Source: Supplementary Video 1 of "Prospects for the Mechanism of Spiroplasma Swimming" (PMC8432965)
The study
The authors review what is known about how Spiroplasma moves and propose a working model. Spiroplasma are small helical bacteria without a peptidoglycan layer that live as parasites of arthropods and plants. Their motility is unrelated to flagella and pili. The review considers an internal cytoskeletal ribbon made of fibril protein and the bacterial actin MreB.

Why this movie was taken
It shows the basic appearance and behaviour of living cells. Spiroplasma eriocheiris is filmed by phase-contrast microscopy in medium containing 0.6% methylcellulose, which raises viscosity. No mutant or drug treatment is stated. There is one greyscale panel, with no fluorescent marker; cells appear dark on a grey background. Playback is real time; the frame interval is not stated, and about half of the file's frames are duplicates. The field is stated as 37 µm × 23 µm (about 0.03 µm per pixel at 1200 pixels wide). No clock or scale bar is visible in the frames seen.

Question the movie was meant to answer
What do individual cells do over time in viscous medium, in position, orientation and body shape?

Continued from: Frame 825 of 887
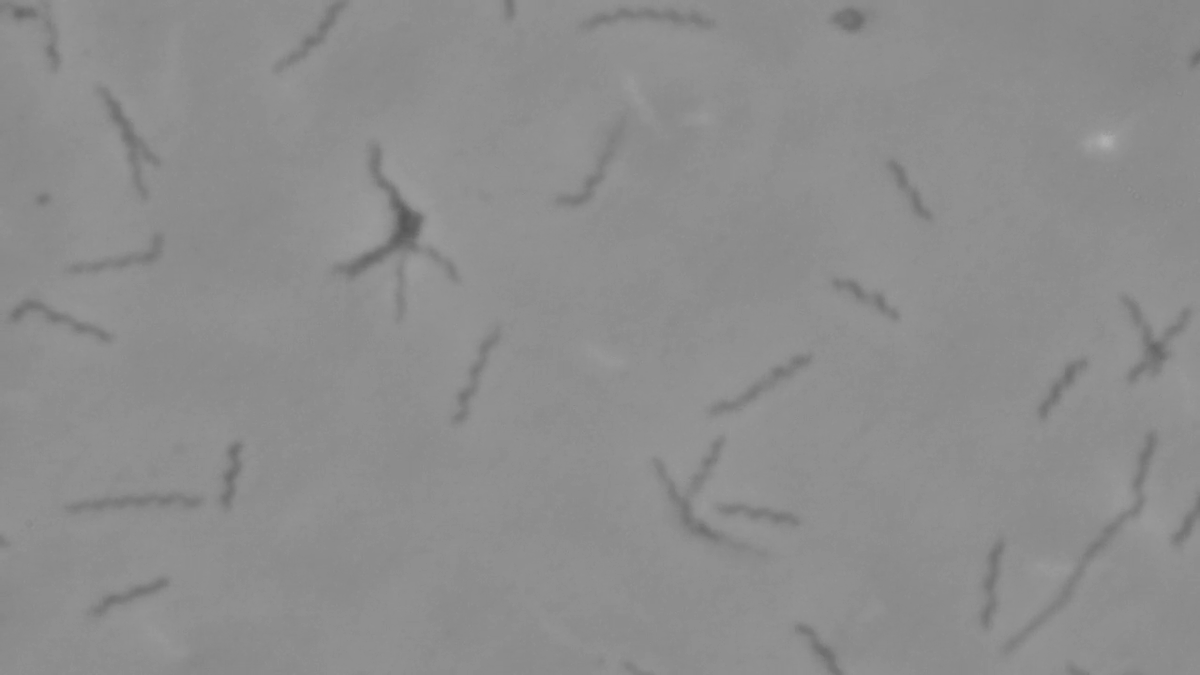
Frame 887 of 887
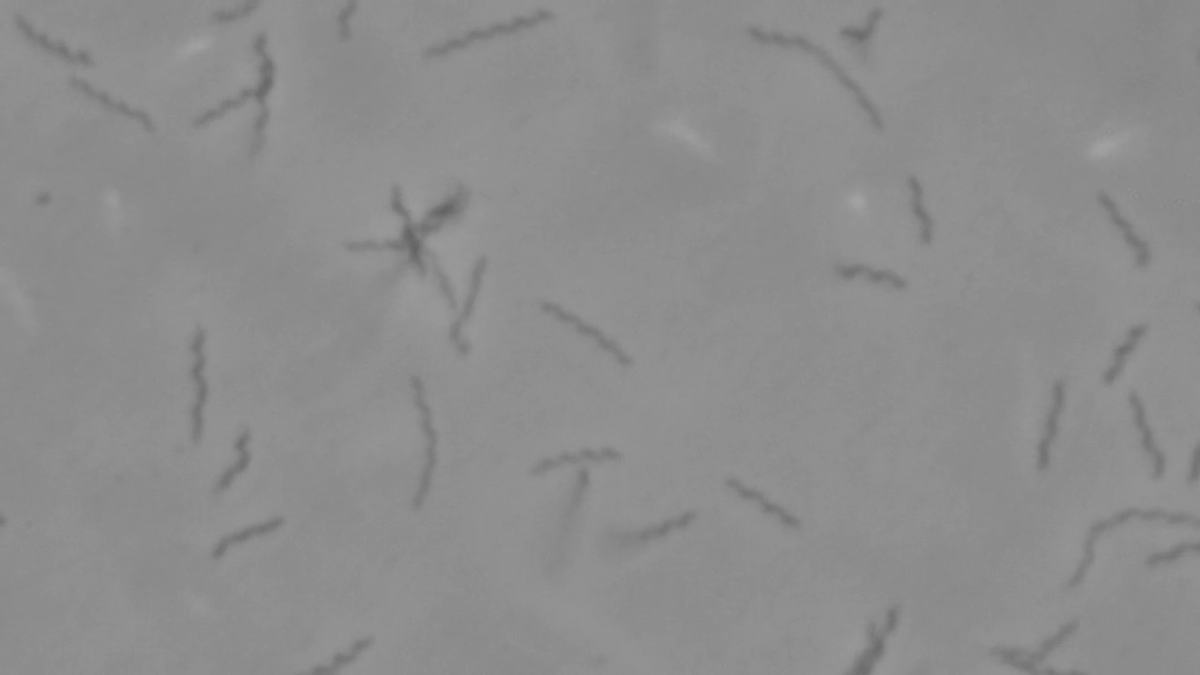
The tangle keeps exchanging members to the end, and one departure changes how I read it. Its lower arm grows steadily longer, detaches and swims clear as a gently curved, roughly 4 µm cell, its tip advancing nearly 6 µm while the junction shifts less than 1 µm. Only about half that length showed at first, so this cell probably lay along its neighbours or tilted in depth, which weakens my suggestion that arms meet only by their ends.

The isolated cell below first moves about 1.5 µm away, then reverses. It briefly becomes compact and blurred, probably tilting, regains its length and swims up to meet the tangle's lower right arm in a V. Thrust can therefore change direction.

Near the upper edge, a cell arches almost in place, then straightens and travels about 5 µm. At left, cells dock, then separate.

The movie thus shows self-driven reshaping, intermittent travel, reversals and reversible contact. In several travelling cells, bends ran from the leading to the trailing end, as the kink model requires. Whether the helix changes handedness at those bends, and how the ribbon and MreB do it, rests on other work.

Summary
Each Spiroplasma cell is a wall-less helical tube. In earlier work, an internal ribbon of fibril and MreB is thought to switch the helix's handedness, sending kinks along the body whose rotation pushes on the fluid. Times are frame numbers because the interval is not stated.

At frame 1 the cells lay mostly dispersed. By frame 97 they were swimming in different directions, and through frame 229 some travelled many micrometres while others bent repeatedly in place. In several travelling cells, sharp bends ran from the leading to the trailing end and stayed nearly still in the medium while the body moved past them (111–133, 173–181, 471–485, 743–755, 821–825). In a bent cell that gained no ground the bend stayed near mid-body (about 7–37). From frame 229, cells gathered into a branched upper-left cluster that exchanged members. Elsewhere, neighbours slid past one another or docked end to end (frames 435–549), so many long bodies were temporary assemblies. The cluster largely dissolved by 615, and another had formed below it by 657. Later clusters bundled at 777, opened into a star by 801–813 and still released a cell before 887. No division was seen.

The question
Largely. Position and orientation are answered clearly: individual cells advanced about 4–9 µm between viewed frames and up to about 14 µm (97, 395), often changed heading, sometimes stalled and sometimes reversed (79–97, 161–177, 851–859). A speck near the left edge holds its place in every frame to within a few hundredths of a micrometre, which rules out stage drift.

Body shape is answered well for isolated cells. They alternated between straight, arched and sharply bent while keeping a helical outline, and progress went with bends sweeping rearward. Contacts, overlap and tilt confuse some other shapes. The handedness on either side of a bend and the roles of fibril and MreB are not shown, nor is the effect of viscosity, without a comparison.

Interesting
1. The star junction at 887 lies within about 0.5 µm of the junction at 289, and some cell covers that spot in over 90% of frames from about 200 on, against about 13% for an average spot. Even while the cluster was dissolved, cell ends stayed there. An adhesive glass site is likely, although another cluster formed elsewhere; cells gathering on one held cell would look the same. Coated versus passivated glass, with surface imaging, would test it.

2. A short cell at lower left keeps one end within about 0.5 µm of one place throughout the movie while the rest bends, tilts in depth and, near 711, swings to the opposite diagonal. It is probably attached by one pole and still active. A second short cell near the lower edge shuttles 1–2 µm about one spot until about 800. A pole or adhesin label could show which pole anchors and whether it is the tapered tip that normally leads (PMC5289999).

3. One isolated cell of about 3.5 µm shortened abruptly at 647 into a three-tipped body of unchanged total darkness and kept that form for many frames. It probably folded over on itself; a second cell in depth is less likely. Another cell had opened from a tight loop by 569. Three-dimensional imaging could show whether a stalled kink or opposing kinks buckle the body.

4. Helices slide closely alongside neighbours without locking (435, 467). Weak membrane adhesion, or crowding by methylcellulose, could bring them together. True contact is uncertain because cells may overlap in depth; two differently labelled populations, imaged across methylcellulose concentrations and with another thickener, would distinguish these.

